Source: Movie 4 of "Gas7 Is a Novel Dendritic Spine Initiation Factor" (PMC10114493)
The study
The authors express, deplete or mutate Gas7 in cultured rat hippocampal neurons and hippocampal slices, and image dendrites and their protrusions (dendritic spines and filopodia) to ask what Gas7 does there.

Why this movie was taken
Gas7 was known to bind the membrane lipid PI(3,4,5)P3 in vitro, so it was filmed alongside a lipid marker in a living cell. The movie shows a dendrite segment of a pyramidal neuron in primary hippocampal culture, 21 days in vitro, co-transfected with GFP-Gas7 and Akt PH domain-mRFP (binds PI(3,4,5)P3 and PI(3,4)P2). No drug treatment is mentioned. Left: GFP-Gas7; middle: Akt PH-mRFP, both in inverted grey (darker = more signal); right: merge, GFP-Gas7 green, Akt PH-mRFP red. The arrows mark one typical Gas7 cluster. One image every 60 s, 15 images (stated as 15 min), played at 8 frames per second; the file may repeat the sequence. No scale bar or clock is visible in the frames supplied.

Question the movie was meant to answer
How are GFP-Gas7 and the lipid marker distributed along the dendrite relative to each other over time?

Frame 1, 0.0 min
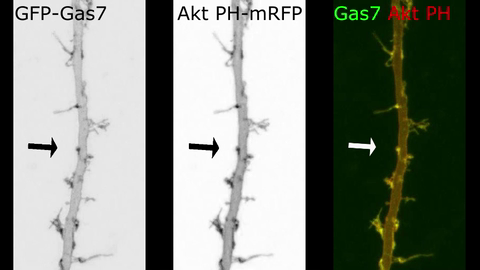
This pyramidal neuron's dendrite carries filopodia and spine-like protrusions, which in other work are built by actin polymerising against the plasma membrane. PI3-kinase makes PI(3,4,5)P3 in that membrane, phosphatases such as PTEN remove it, and the lipid recruits proteins that regulate actin. Gas7 binds membrane through its F-BAR domain, and F-BAR proteins generally assemble into arrays that can shape membrane and link it to actin. The movie asks whether Gas7 gathers where the Akt PH probe reports PI(3,4,5)P3 or PI(3,4)P2, and whether the two stay together.

At the start, both proteins fill the shaft fairly evenly, probably as a largely cytosolic pool, and both are enriched in discrete patches along the dendrite's edge. The arrowed Gas7 cluster sits against the shaft with Akt PH concentrated at the same place, and another shared patch lies at the base of a long, thin filopodium. Several protrusions branch into tufts, unlike the compact mushroom spines common at this age; overexpressed Gas7 may contribute, but no control is shown. The overlap fits Gas7 residing on phosphoinositide-rich membrane, but without a volume or general membrane marker, locally folded membrane or thicker cytoplasm could raise both signals. One frame cannot show which came first.

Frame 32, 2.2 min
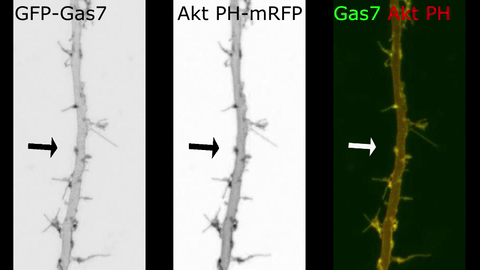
The dendrite is rapidly remodelling its protrusions while its shared Gas7 and Akt PH patches mostly stay in place. Beside the branched tuft above the arrowed cluster, a short, kinked process, about one shaft-width long at the start, lengthens and forks by about 1 min, and by 2 min a straight filopodium roughly three shaft-widths long stands there. This rapid outgrowth is probably driven by bundled actin polymerising at the tip, although the process may also have straightened or swung into focus. Below the arrow, a compact clump already rich in both proteins sends out two slender processes, one away from the shaft and one along it toward the next tuft. Meanwhile the filopodium with a patch at its base loses about two-fifths of its length and keeps that patch.

The arrowed cluster also persists with both signals, so co-enrichment lasts longer than individual filopodial movements. The clump would fit Gas7 and phosphoinositides marking a site ready for outgrowth: in other hippocampal neurons, most exploratory filopodia emerge from an actin patch that forms first (PMC4381785). Yet the long straight filopodium is pale in both channels and has no strong patch at its base. A dense patch therefore neither guarantees extension nor seems to be required for it.

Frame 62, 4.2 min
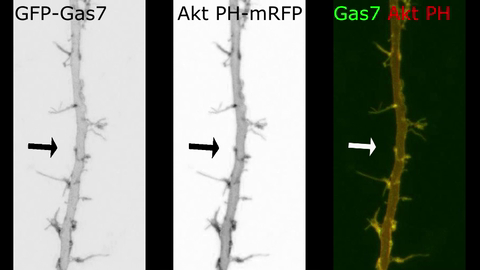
Two protrusions rooted in shared Gas7 and Akt PH patches now grow out, while the pale, patch-free filopodium shortens. The filopodium above the arrow nearly doubles in length in the last minute and forks near its tip. The clump below the arrow extends its upper process steadily to twice its earlier length, while its process along the shaft draws back. Actin polymerisation probably drives the outgrowth, with new filaments splitting off at the fork. By 3 min the long straight filopodium has lost about a third of its length and kinked, as if its actin core had lost stiffness, but it then holds that length.

The patch beneath the forked filopodium changes in a telling order. It swells by about two-fifths in both channels by 3 min, while the filopodium is still short, then shrinks as the filopodium extends. Membrane or proteins from the patch may feed the protrusion or disperse; a focus shift could contribute. The clump stays dense, so depletion is not a rule. The arrowed cluster loses roughly half of its excess over the shaft in both channels, without producing a clear protrusion. Gas7 and the lipid probe thus fall together, within the one-minute sampling, which leaves their order unresolved.

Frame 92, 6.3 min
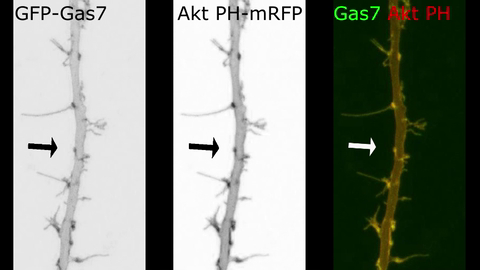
The filopodium above the arrow changes from a short fork into one long process, while its root regains a dense patch of Gas7 and Akt PH. By 5.3 min the fork is gone, one branch having either retracted or zipped onto the other, and the patch has enlarged in both channels. Only in the next minute does the process almost double in length, probably through fast actin polymerisation at its tip. Its shaft stays pale in both channels, so the enrichment remains basal rather than following the growing tip.

Because the patch stays dense during this larger extension, it weakens my earlier suggestion that the patch is used up to feed the protrusion. Twice now the patch has swollen one step before its filopodium lengthened. A basal domain that recruits actin regulators would fit that order, but the clump also became denser in the same step, so a shared focus change could contribute, and one site cannot show cause.

Not every shared patch persists. The branched tuft opposite loses its dense core by 5.3 min, with both signals falling by about a quarter in one step as its branches begin to merge.

The clump below the arrow puts out a new lower process and keeps its upper one. The arrowed cluster recovers slightly in both channels without forming a filopodium.

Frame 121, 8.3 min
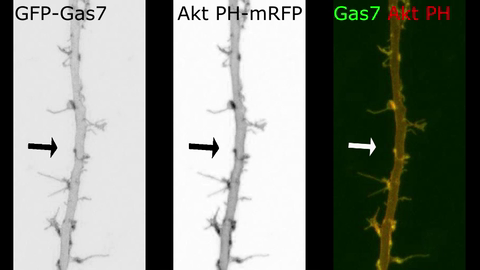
The filopodium above the arrow collapses to about half its length within a single one-minute step, and its root swells into a rounded lobe. It bends as it shortens, so its actin core was probably disassembling or being pulled rearward, and the returning membrane may have folded into the lobe. Gas7 and Akt PH both concentrate in a dense crescent on the lobe's shaft side, leaving its outer part paler. The crescent looks stronger for Akt PH, but relative to the shaft Gas7 is enriched about threefold and the lipid probe about two and a half times, so the two have not separated. Their joint excess rises by half or more in this step, while the clump below does not follow, so the gain is local.

Such a crescent would fit a ruffle or cup. In macrophages Gas7 assembles into sheets on phagocytic cups, and in HeLa cells it forms patches at ruffles (PMC6802115). Folded membrane alone could also raise both signals. Here the patch swells without its filopodium growing, so a larger patch does not always go with extension, and it does not stabilise the filopodium.

Below the arrow, the clump extends its lower process while keeping the upper one, and near the top a straight process shortens into a tuft. The arrowed cluster remains compact in both channels without growing a filopodium.

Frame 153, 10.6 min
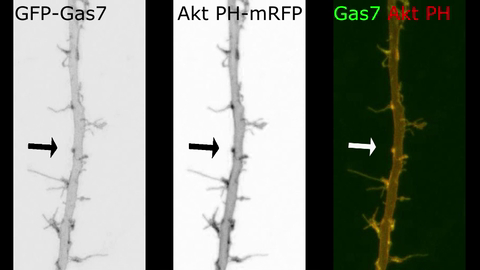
The dendrite clears the swollen lobe above the arrow within one sampling step, leaving a compact patch of Gas7 and Akt PH that persists to 10.6 min. So fast a collapse fits a brief ruffle or cup folding back or closing, but no internalised vesicle can be followed, so uptake remains a guess. The crescent shrinks in both channels, so neither protein is visibly left behind. Its filopodium stays bent and hardly changes length, so losing the lobe did not set off further retraction.

Below the arrow, the clump's upper process lengthens by about a third in the first step, then straightens and holds, probably as actin polymerisation pushes its tip. No patch growth comes first here, unlike at the filopodium above. The clump also probes along the shaft toward the branched tuft farther down: a thin process is out by 8.5 min, has largely withdrawn a minute later, and is back by 10.6 min. Its root stays dense in both channels through these changes, so one patch can serve several short-lived processes. The arrowed cluster holds steady, then becomes rounder and denser in both channels by 10.6 min, still without a filopodium. Akt PH is back near its starting level over the shaft, while Gas7 has regained only part of its loss. Renewal of the two at this site is possible, though local membrane folding could produce the same rise.

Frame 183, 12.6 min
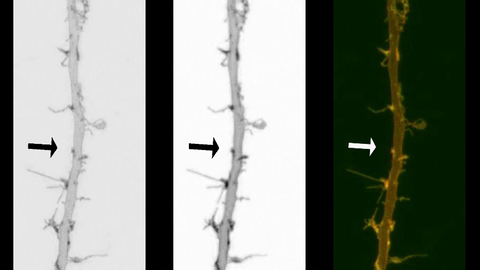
Two dendritic sites change shape in the last one-minute step, with different relationships to Gas7 and Akt PH. Below the arrow, the clump's process along the shaft, withdrawn by about 11.6 min, is sent out again and reaches farther toward the branched tuft than before, probably by fast actin polymerisation, although a process swinging into focus could look similar. A process from that tuft points back toward it, but a gap of about a third of a shaft-width remains, so no contact is shown. Repeated outgrowth from one place suggests that the site stays able to make filopodia. The clump's root becomes slightly denser and more compact in both channels as the process extends, again arguing against the patch being used up.

The ragged tuft opposite, just above the arrow, becomes a rounded head on its stalk. Its branches may have merged beneath a spreading membrane veil, as branched actin can produce, or curled together. The head stays pale beside the dense patches, so this remodelling needs no strong shared enrichment, and nothing shows that it is a synaptic spine.

The arrowed cluster stays round to about 12 min, then shrinks and pales by about a tenth in both channels, a weaker version of its earlier joint fading.

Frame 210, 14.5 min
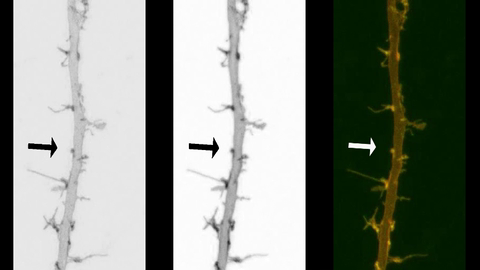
The clump below the arrow switches its lower process from a thin filopodium to a broad, leaf-like lobe by 13.7 min, and in the same sampling step its process along the shaft shortens by about a third. The spreading fits a membrane veil pushed out by branched actin, although a flat process rotating into view could look similar. The lobe stays pale in both channels beside a dense root, so this widening shows no strong enrichment of Gas7 or Akt PH. The shortening process never visibly bridges the gap to the tuft, so it was probably exploratory.

Above the arrow, the patch at the filopodium's root extends into a short second branch beside the older, pale filopodium, carrying both signals. Opposite, the rounded head flattens and becomes less regular again, which fits a transient actin-based shape rather than a maturing spine.

The arrowed cluster stays compact in both channels without forming a filopodium, but it does not regain the density it had near 11 min. Over the movie, Gas7 and the lipid probe mostly share persistent patches at the dendrite's edge while their protrusions come and go, although the dense core of the tuft opposite was lost early. That supports association with phosphoinositide-rich membrane, but not direct binding or causation.

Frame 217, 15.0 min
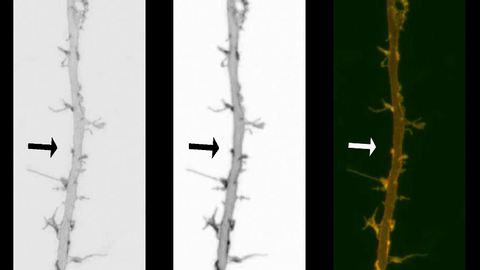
The dendrite withdraws the leaf-like lobe below the arrow within one sampling step, leaving a short, thin, knobbly process in its place. The lobe was therefore a transient veil lasting under about two minutes, probably collapsing as its branched actin network disassembled, although a flat sheet turning edge-on could look similar. The last of the clump's process along the shaft disappears in the same step. The clump's root stays dense in both channels and its long upper process holds its length, so loss of the lobe neither disperses the shared Gas7 and Akt PH patch nor destabilises every neighbour.

Above the arrow, the short second branch swings outward from the filopodium, drawing the dense root patch into a longer strip in both channels, while the filopodium itself hardly changes. The head opposite separates further into short branches, again without a dense shared patch.

The arrowed cluster ends the movie compact beside the shaft, without a filopodium. In this last step its Akt PH signal rises slightly while Gas7 pales, a small difference that cannot be read as separation after a slow loss of GFP signal. Its co-enrichment outlasts these brief shapes, but what keeps it there remains unresolved.

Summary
The dendrite keeps shared Gas7 and Akt PH patches along its edge while protrusions beside them grow and collapse within minutes. PI3-kinase probably supplies the lipid, Gas7 binds the membrane, and actin drives the protrusions, but the movie shows only the Gas7 and lipid-probe signals.

At 0 min both markers fill the shaft and concentrate in edge patches, including the arrowed cluster. By 4.2 min a forked filopodium above the arrow and a process from the clump below it have extended, while the cluster has lost about half of its excess signal. At 5.3 min the root of the forked filopodium regains a dense patch as the tuft opposite loses its core, and by 6.3 min the process has nearly doubled in length. By 8.3 min it has collapsed and its root has swollen into a lobe, which later clears. The clump sends a process along the shaft several times, farthest at 12.6 min, when a head has also rounded up opposite. By 15.0 min that process and a brief leaf-like lobe have gone and the head is ragged again, but the arrowed cluster remains.

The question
Largely answered for distribution. Gas7 and the lipid probe share a fairly even pool in the shaft and are co-enriched in mostly persistent edge patches (0, 4.2, 8.3, 12.6 and 15.0 min). Relative to the shaft, the main patches hold about 2 to 3.5 times more Gas7 and about 1.5 to 2.5 times more Akt PH, so Gas7 is at least as concentrated there. The weaker Akt PH contrast may reflect a larger soluble pool or blurrier optics. The two never separate clearly: even in the lobe at 8.3 min both form the same crescent. Shaft GFP signal falls by about a tenth while Akt PH falls by only a few per cent, probably through faster GFP bleaching. Gas7 enrichment in patches also drifts down slowly, so late ratio changes are weak evidence. Without a membrane marker, a non-binding PH mutant or faster sampling, lipid specificity, binding and order remain unresolved.

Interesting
1. The root above the arrow swelled and cleared within minutes (8.3 to 10.6 min), with both markers on its shaft side. It could be a ruffle or cup, since Gas7 forms sheets on phagocytic cups in macrophages and patches at ruffles in HeLa cells (PMC6802115). Confidence is low to moderate, since it happened once and no vesicle was followed. Filming every few seconds with fluorescent dextran and an actin marker would test uptake.

2. The arrowed cluster faded strongly by 4.2 min and regained density by 10.6 min, Akt PH more fully than Gas7, without making a filopodium; a later fade was slight. Reassembly at a fixed site is possible, with moderate confidence in the first fading but low confidence in the cause, because focus or folding could produce it. Fast z-stacks with a membrane marker, photobleaching recovery and acute PI3-kinase inhibition would separate these.

3. The patch above the arrow swelled one step before its filopodium extended, twice (3 to 4.2 and 5.3 to 6.3 min). In other hippocampal neurons most filopodia arise from pre-formed actin patches whose membrane is highly folded (PMC4381785), and in the paper's Movie 2 Gas7 patches overlap LifeAct patches. Patches might therefore be launch sites, but confidence is low: the swelling at 8.3 min gave no extension, the clump's process grew at 8.5 min without prior swelling, and a filopodium without a dense patch lengthened by 2 min. Local optogenetic PI3-kinase activation, with and without Gas7 depletion, would test cause.

